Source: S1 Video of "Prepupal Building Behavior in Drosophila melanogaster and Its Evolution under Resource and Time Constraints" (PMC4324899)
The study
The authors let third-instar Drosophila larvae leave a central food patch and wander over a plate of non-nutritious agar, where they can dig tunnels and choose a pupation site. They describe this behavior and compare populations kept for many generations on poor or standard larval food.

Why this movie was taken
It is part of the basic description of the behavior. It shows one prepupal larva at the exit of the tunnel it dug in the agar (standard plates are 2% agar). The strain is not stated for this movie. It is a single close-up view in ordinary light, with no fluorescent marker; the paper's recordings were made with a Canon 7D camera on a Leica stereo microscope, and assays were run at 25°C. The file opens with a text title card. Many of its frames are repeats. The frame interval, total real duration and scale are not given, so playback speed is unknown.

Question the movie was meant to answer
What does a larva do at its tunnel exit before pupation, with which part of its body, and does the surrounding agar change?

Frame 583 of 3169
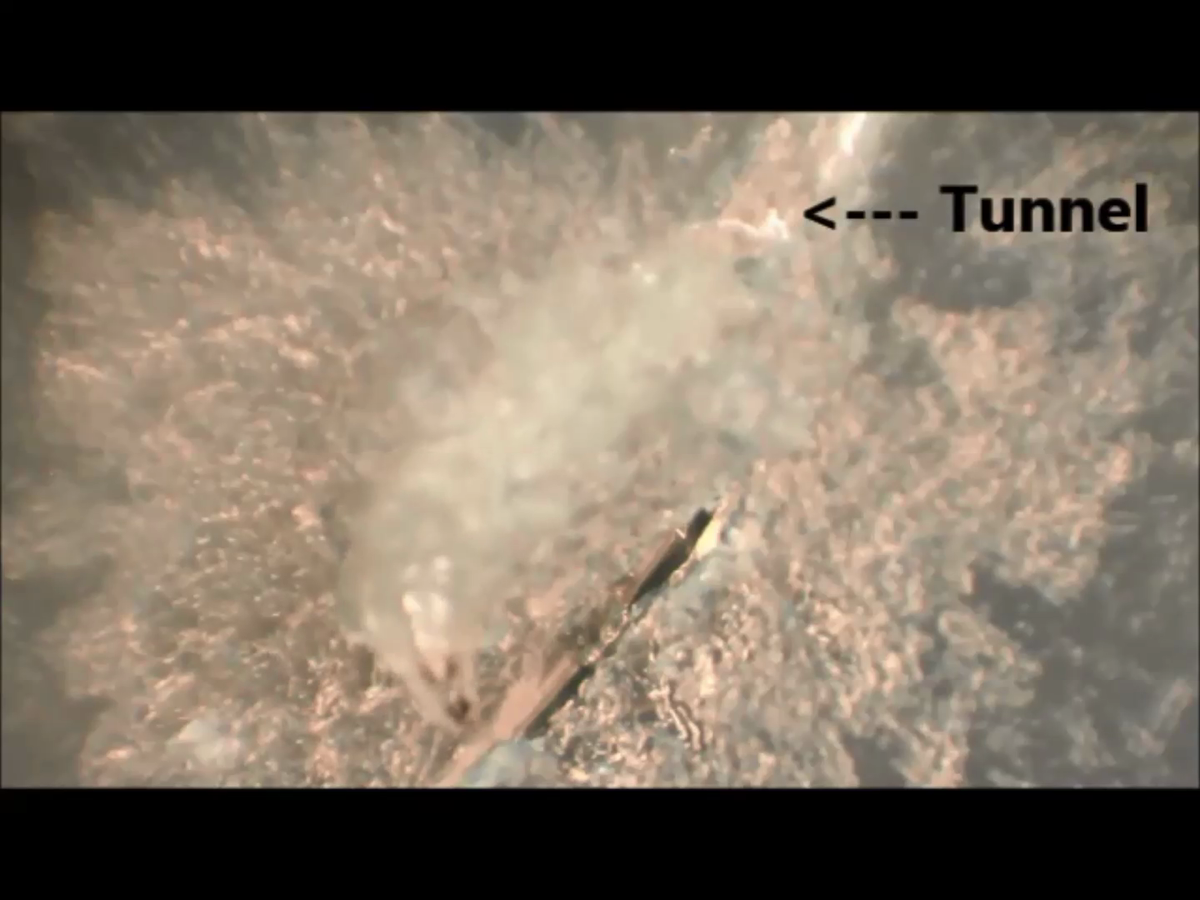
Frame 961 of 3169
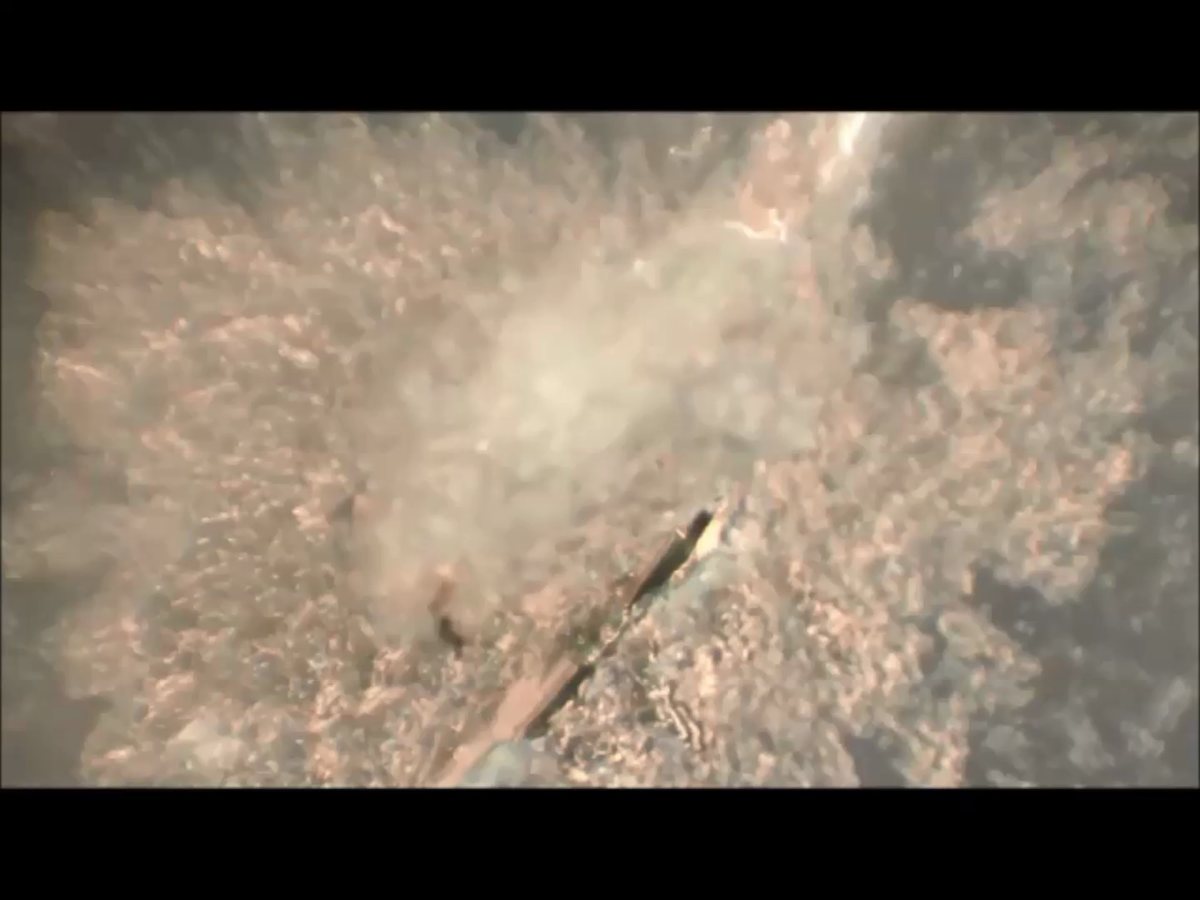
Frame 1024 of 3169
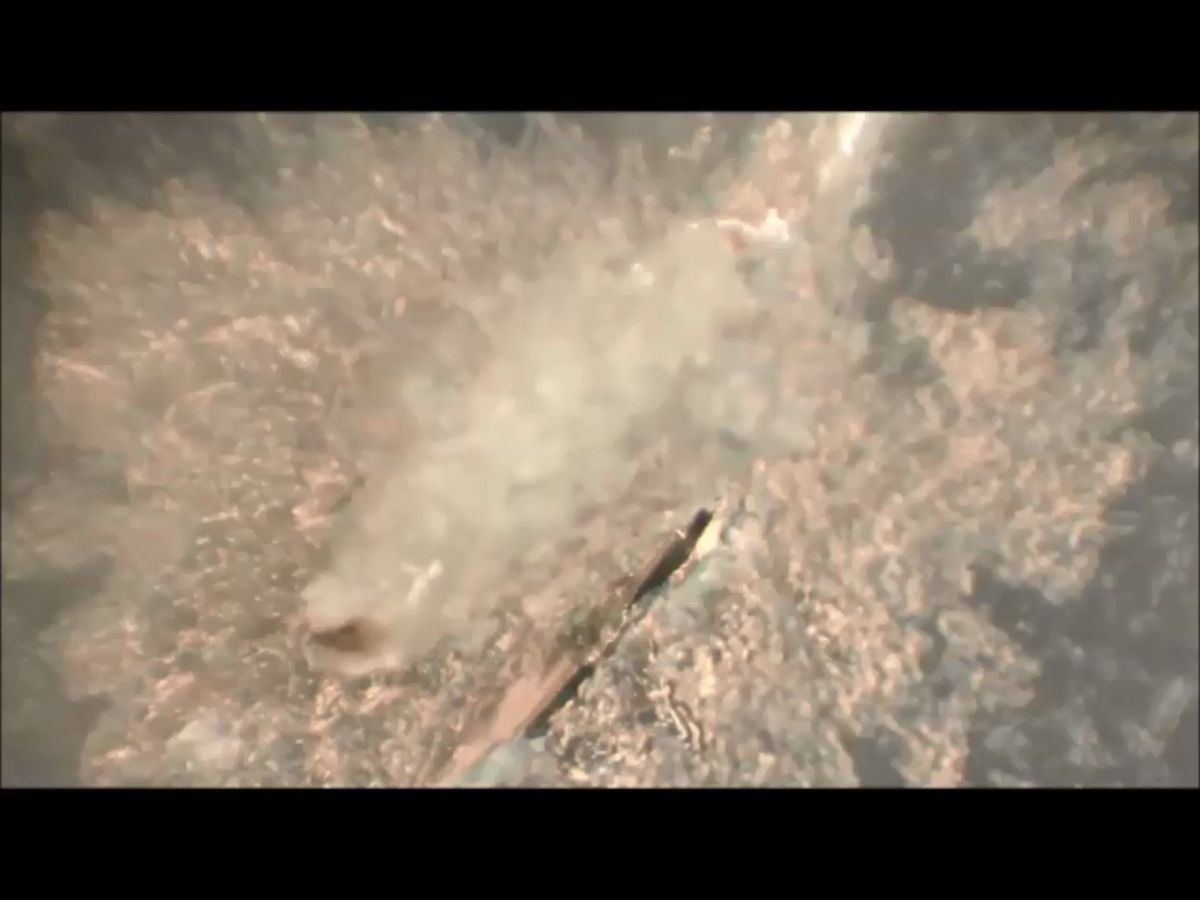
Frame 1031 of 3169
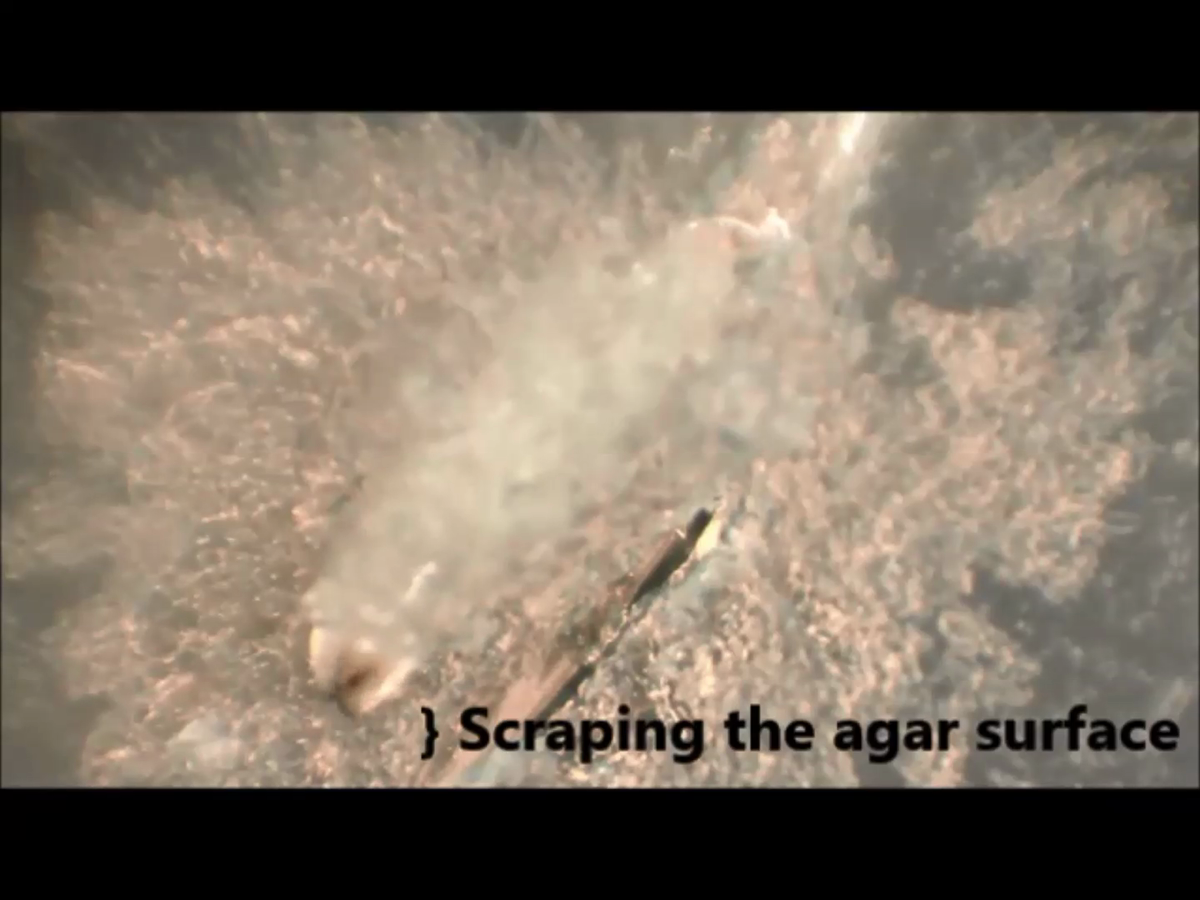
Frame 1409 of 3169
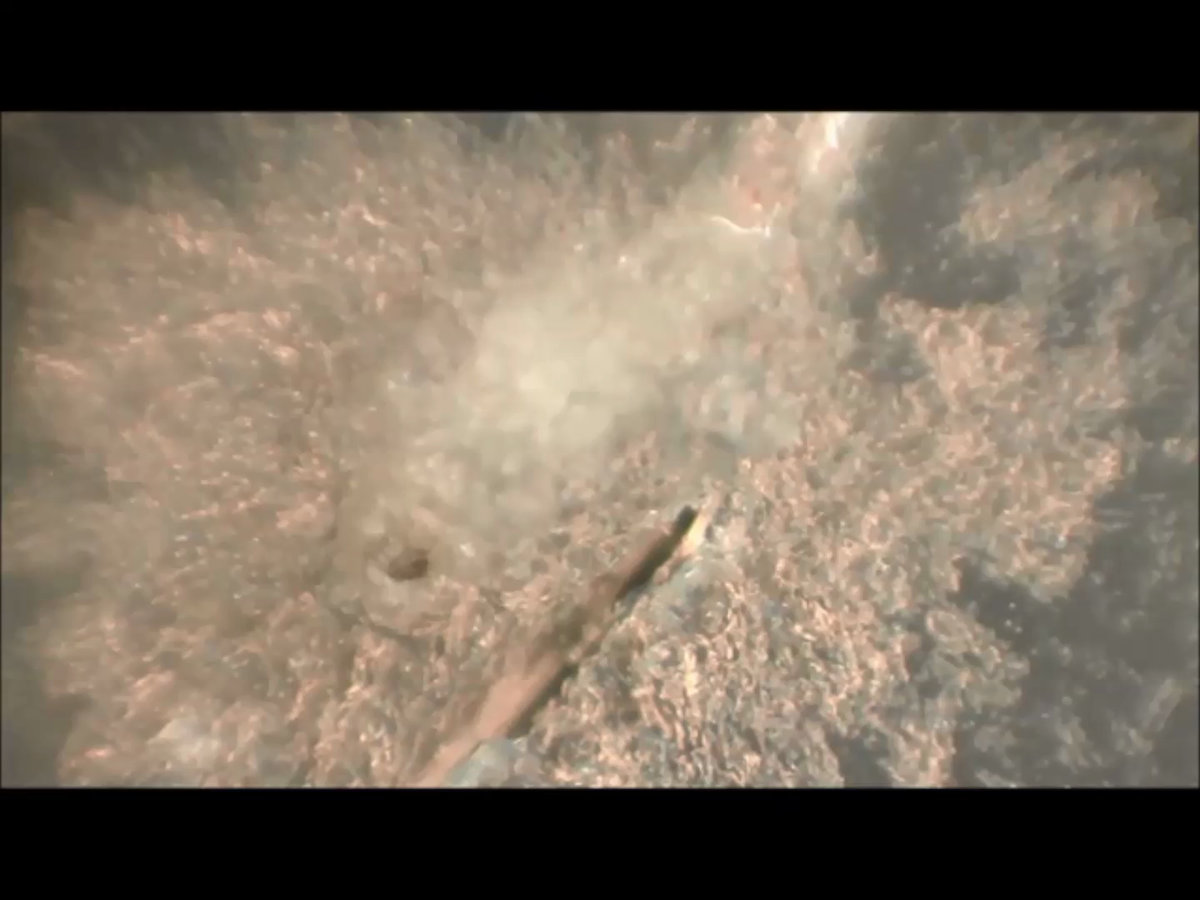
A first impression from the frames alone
Rough patch may be a fan whose radius is set by one stretched body length. Seen: the rear stays near the tunnel, the rough agar ends at a scalloped border not far beyond the farthest hook positions, and that border does not advance during filming or across the hour. Rough agar also lies beyond the slit, where no filmed stroke goes. Inference: the tunnel mouth may act as a pivot, so the larva clears a fan about one stretched body length in radius and stops when nothing fresh is in reach. The area beyond the slit would have been worked earlier from another body angle. This would be a simple construction rule needing no measurement of the patch.

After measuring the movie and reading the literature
Scraped patch is not a constant-radius fan
In one filmed fly larva about to pupate, the patch of scraped agar around its tunnel exit keeps roughly the same edge for an hour, but the edge lies at very different distances from the exit, so the film does not support a simple rule of scraping out to one body length.

Two tests the proposed rule needs cannot be run: there is 1 larva with its rear hidden and no scale, so patch size cannot be compared with body length, and the first minutes after emergence were not filmed.

A wandering Drosophila larva that has dug through agar keeps its rear in the tunnel and rasps the surface outside before it pupates. The first reader proposed that the tunnel mouth is a pivot, so that the larva clears a fan one stretched body length in radius.

Part of what was seen holds. With the three camera positions aligned, the tunnel-end mark stays in place. The scalloped edge shows no consistent advance over the captioned hour: 5 of 9 rays agree within 15 px between the first and last views, and 7 of 9 within 25 px between the second and last, but the remaining rays differ by 44-113 px. Rough agar lies beyond the slit, while accepted hook positions cover only about 28 degrees of bearing.

The constant radius fails. On 15 of 17 measurable rays the edge runs from 289 to 847 px from the visible mouth, and the range stays 2.7-3.2-fold at three thresholds. The farthest hooks confirmed by eye were at 676 px. Eight of 15 rays fall more than 100 px short of that and four lie beyond it. Some evidence goes the other way: at 160-180 degrees the edge is within 50 px of the reach, and hooks came close to the frame bottom, so the true reach may be larger. Short rays also do not exclude reach as an upper limit. What is contradicted is one constant radius about the present mouth.

The grain of the scraped agar is radial above chance, and pooled data put its centre 180-270 px from the mouth. A stricter half-patch test supports this on the left in two views (6 of 6 runs), weakly in the third (1 of 3) and not at all on the right (0 of 9). A displaced working pivot is therefore only a hint. That the larva worked earlier from other stances is inferred, not seen.

The paper already states that the rear is retained while the hooks rasp "all around the exit" for over an hour, in all embedding larvae. Its text, Methods, both figures and supplement give no patch size or stopping rule. Searches found no such rule for larvae.

The confirmed behavior is thus in the paper, and the new rule, in its simple form, does not fit this one patch.

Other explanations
(a) Fixed pivot at the visible mouth with constant radius of one stretched body length (about 5%). For: rear anchored; no consistent edge advance; grain scores above chance about the mouth (0.32-0.42 vs shuffle limit 0.10-0.17); 3 rays at 160-180 deg are near reach. Against: 2.7-3.2-fold radius range; CV still 0.16 or more at all 9 pivots tried within 100 px. Body length not measurable.

(b) Reach is only an upper limit, or the larva slid or shifted stance so that sectors had different pivots (about 25%). For: a free circle fits better (centre near 780-800, 180-220; CV 0.10-0.11; rms 55 px); hints of displaced grain centre. Against: that centre is on the larva's mid-body, was fitted after the fact, and the grain does not favour it (0.26-0.41). No change of stance was filmed.

(c) Patch partly made by another larva, or rough before breakthrough (about 5%). The paper says shared tunnels are common. Untested here.

(d) An edge produced only by light or focus: unlikely, since the scalloped edge recurs in 3 of 3 camera positions, but its exact line is uncertain by tens of px and by more than 100 px on a few rays.

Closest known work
Nearest, opened: PMC4324899 (the source). Same: anchored rear, rasping all round the exit, same movie. Left as new: only pixel geometry of one patch (non-constant radius), which is a negative result for the proposed rule.

PMC4975476 (opened, passages): wandering larvae tunnel in agarose and lov tracheal knockdown stops it; the passages returned do not treat an exit patch.

PMC6452065 (opened, passages): antlion pits, initial spiral radius about 0.525 of pit radius; a digging geometry in another insect by another mechanism.

PMC6098008 (abstract opening only): rule-based construction by pufferfish, not reach-limited.

Searches 13, 14, 16, 25, 26, 30, 34, 35 returned no larval scraped-patch rule; they match titles and abstracts only.

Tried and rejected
- Hook tracking in view C locked on the slit; all C points and the B points on the slit were dropped.
- A check returned nothing; SIFT was unavailable, so ORB was used.
- In a check the texture-based edge test failed for lack of usable rays and the script stopped, so edge results rest on colour alone.
- Border values used in checks were picked from a check, with the 110 deg value rounded by hand; a check replaces them.
- Mask areas disagree between views (IoU 0.70-0.79).
- Displaced streak centre: first reported as excluding the mouth in all views; the half-patch test fails on the right (0 of 9) and mostly in B-left (1 of 3), so it is downgraded.
- Mid-body circle: fitted after the fact.
- Final clip not used for scale.

